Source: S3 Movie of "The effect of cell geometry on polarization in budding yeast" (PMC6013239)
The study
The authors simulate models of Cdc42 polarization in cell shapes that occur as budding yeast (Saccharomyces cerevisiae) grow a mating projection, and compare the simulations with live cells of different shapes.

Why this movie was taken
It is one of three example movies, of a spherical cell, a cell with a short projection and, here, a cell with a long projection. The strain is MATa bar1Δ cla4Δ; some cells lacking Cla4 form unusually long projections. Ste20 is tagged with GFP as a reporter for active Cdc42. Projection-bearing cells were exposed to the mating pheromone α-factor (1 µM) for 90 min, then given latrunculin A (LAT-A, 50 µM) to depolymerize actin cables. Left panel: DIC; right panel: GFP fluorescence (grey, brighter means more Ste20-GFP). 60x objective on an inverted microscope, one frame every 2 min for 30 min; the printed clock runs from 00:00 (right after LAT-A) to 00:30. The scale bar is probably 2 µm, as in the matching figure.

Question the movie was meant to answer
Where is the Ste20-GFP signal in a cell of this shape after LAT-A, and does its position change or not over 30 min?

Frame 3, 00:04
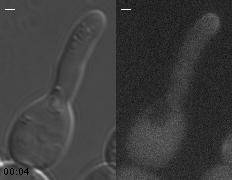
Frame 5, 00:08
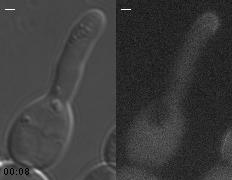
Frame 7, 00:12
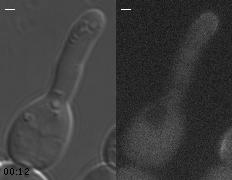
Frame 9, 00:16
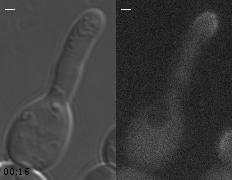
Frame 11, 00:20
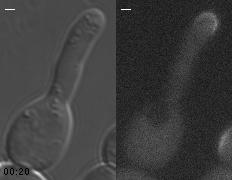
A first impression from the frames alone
Tip Ste20-GFP dips, then rebuilds past its starting level at the same site without visible growth. Frames: the thin apical rim is hard to see from about 00:04 to 00:12. Tip signal is back to about its starting level by 00:14 and higher by 00:16 to 00:20, while the body dims. The background predicts where the signal should be, but not a dip with overshoot. Established: LAT-A blocks both vesicle delivery, which dilutes or perturbs a polarity patch, and actin-dependent endocytosis. Inference: the dip may be an acute response to losing actin or to adding the drug. The later gain could come from Cdc42 feedback freed of vesicle dilution, or from receptor and Gβγ retained because endocytosis stops. Focus may contribute to rim sharpness, but the total tip signal also rises.

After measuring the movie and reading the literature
Polarity patch at yeast tip fades, then recovers
In one yeast cell with a long mating projection, the polarity marker at the tip faded within about 6 minutes of adding an actin-removing drug and was back at the same tip by about 16 to 20 minutes, so a cell that looks unchanged in its first and last frames was not unchanged in between; why it faded is untested.

What could not be tested comes first. There is no solvent control, no frame before the drug, no z-stack and one cell per shape. The cause of what follows is therefore open.

What is seen: in the single long-projection cell, the thin apical Ste20-GFP rim fades and returns. Its peak goes 48 -> 30 -> 64 -> 56 at 0, 6, 20 and 30 min. Total tip light goes 18.6 -> 14.0 -> 22.4 -> 19.8 thousand units (background-region SD 0.25), with the shaft unchanged at 6 min. Rim contrast over the tip interior goes 11.9 -> 0.3 -> 20.0 -> 18.0, but it is near zero in one frame only, and the tip interior remains brighter than the shaft throughout. The patch weakens strongly; it is not shown to vanish.

Focus is an incomplete explanation. Blur lowers the rim but not total light, and DIC sharpness is steady. Yet the image settles by a few pixels during the same minutes, and a single plane cannot exclude rotation of the patch.

The overshoot is weak: 21% in flux at its peak, about 6% averaged over 22-30 min, against one already falling baseline frame. My first alignment exaggerated it, and my first contrast measure did not show even the dip. There is no measurable growth during recovery.

The other movies are mixed. The starting cap weakens in 2 of 2. In the sphere it halves by 18 min and recovers nearby, never falling below 1.6 times the body. In the short-projection cell it does not recover; a new cap forms at the other end. Neither overshoots at the original site.

The paper compares position at 0 and 30 min and shows only those frames. Its statement concerns location, which is indeed kept; the passages read do not mention the drop.

The nearest paper opened, PMC4728132, already states that clusters in latrunculin-treated yeast serially assemble and disassemble, sometimes relocating. I favour one such partial cycle (55%) over a handling or drug-stress response (25%), for which fission yeast offers a precedent, or focus (15%). The endocytosis and vesicle-dilution ideas are untested. What is left as new is the setting: a pheromone-treated projection without Cla4, and a caution, from 2 of 2 cells shown as stable, that matching endpoints can hide a partial collapse. Z-stacks from before the drug, in LAT-A and in solvent, would decide it.

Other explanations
(1) Transient response to handling, solvent or drug stress: about 25%. For: the fall is under way by 2-4 min and reverses with, as far as described, drug still present; in fission yeast LatA dispersal of the Cdc42 module is caused by MAPK Sty1 (PMC5106388). Against: 18-min minimum in S1; that paper says LatA does not activate Hog1 in budding yeast and finds no known direct counterpart. Needs a solvent control; not testable. (2) Focus, tilt or rotation of the patch out of the focal plane: about 15%. For: x-y settling in the same minutes, single plane, slightly softer edge at 6 min. Against: flux loss, blur simulation, steady DIC sharpness, and all three thirds of the rim falling together. Flux is conserved only if the imaging is wide-field, and Methods name only an inverted microscope and 60x/1.4 objective. (3) Receptor or G-beta-gamma retained by blocked endocytosis, or relief of vesicle dilution, causing the late gain: about 5%; possible, untested, and the late gain itself is modest. (4) Bleaching or display scaling: excluded for the dip and recovery; background stays 37-39 and the body falls steadily while the tip reverses.

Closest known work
Nearest: PMC4728132 (opened, passages). It states that in latrunculin-treated yeast polarity clusters serially assemble and disassemble, sometimes relocating, much more than in untreated cells (citing Howell 2012, Okada 2013, Wedlich-Soldner 2004, Wu 2013; none opened), and that clusters can oscillate or disappear through Cdc24 phosphorylation. Same: weakening and re-formation of a cluster without actin. Left as new: one pheromone-treated cla4-delta cell with a long projection, a partial loss over 6 min and recovery by 16-20 min at the same tip. Whether the cited originals include mating cells was not checked.
PMC5106388 (opened, passages): LatA disperses CRIB from fission yeast tips through Sty1; other species, stress cause.
PMC11259211 (opened, passages): LatA disrupts Cdc42 oscillations in fission yeast, with loss of CRIB at the ends.
PMC8824340 (opened, passages): Spa2-GFP, same alpha-factor and LatA doses, before and at 15 min; different marker, different cells per time point.
PMC10569529 and PMC9027094 (opened, passages): clusters assemble, move and disappear in mating yeast, no latrunculin passage found.
PMC2440520 (opened, passages): polarized growth without F-actin on leaving quiescence; no cap time course seen.

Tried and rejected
Whole-frame DIC registration gave a false doubling of the rim (apex 14.8 -> 32.7) because the frame 1 tip lay off the ROI; local GFP alignment shrank it. The first rim-minus-core measure was negative in all frames and showed no dip, because its rim ROI included the dim outer edge; a ring placed on the radial peak (8-11 px) resolves it, but this ring was chosen after seeing the profiles. Shaft/tip edge-fit widths were noisy. The angular centroid was insensitive; thirds of the rim show mild wandering. My earlier wording 'lost and rebuilt' was too strong: a check shows incomplete loss in S1 and S3. The right-hand neighbour brightens (12.9 -> 71.7) but is cut by the frame and drifts in, so it is not counted. The search for Kuo 2014 was refused.

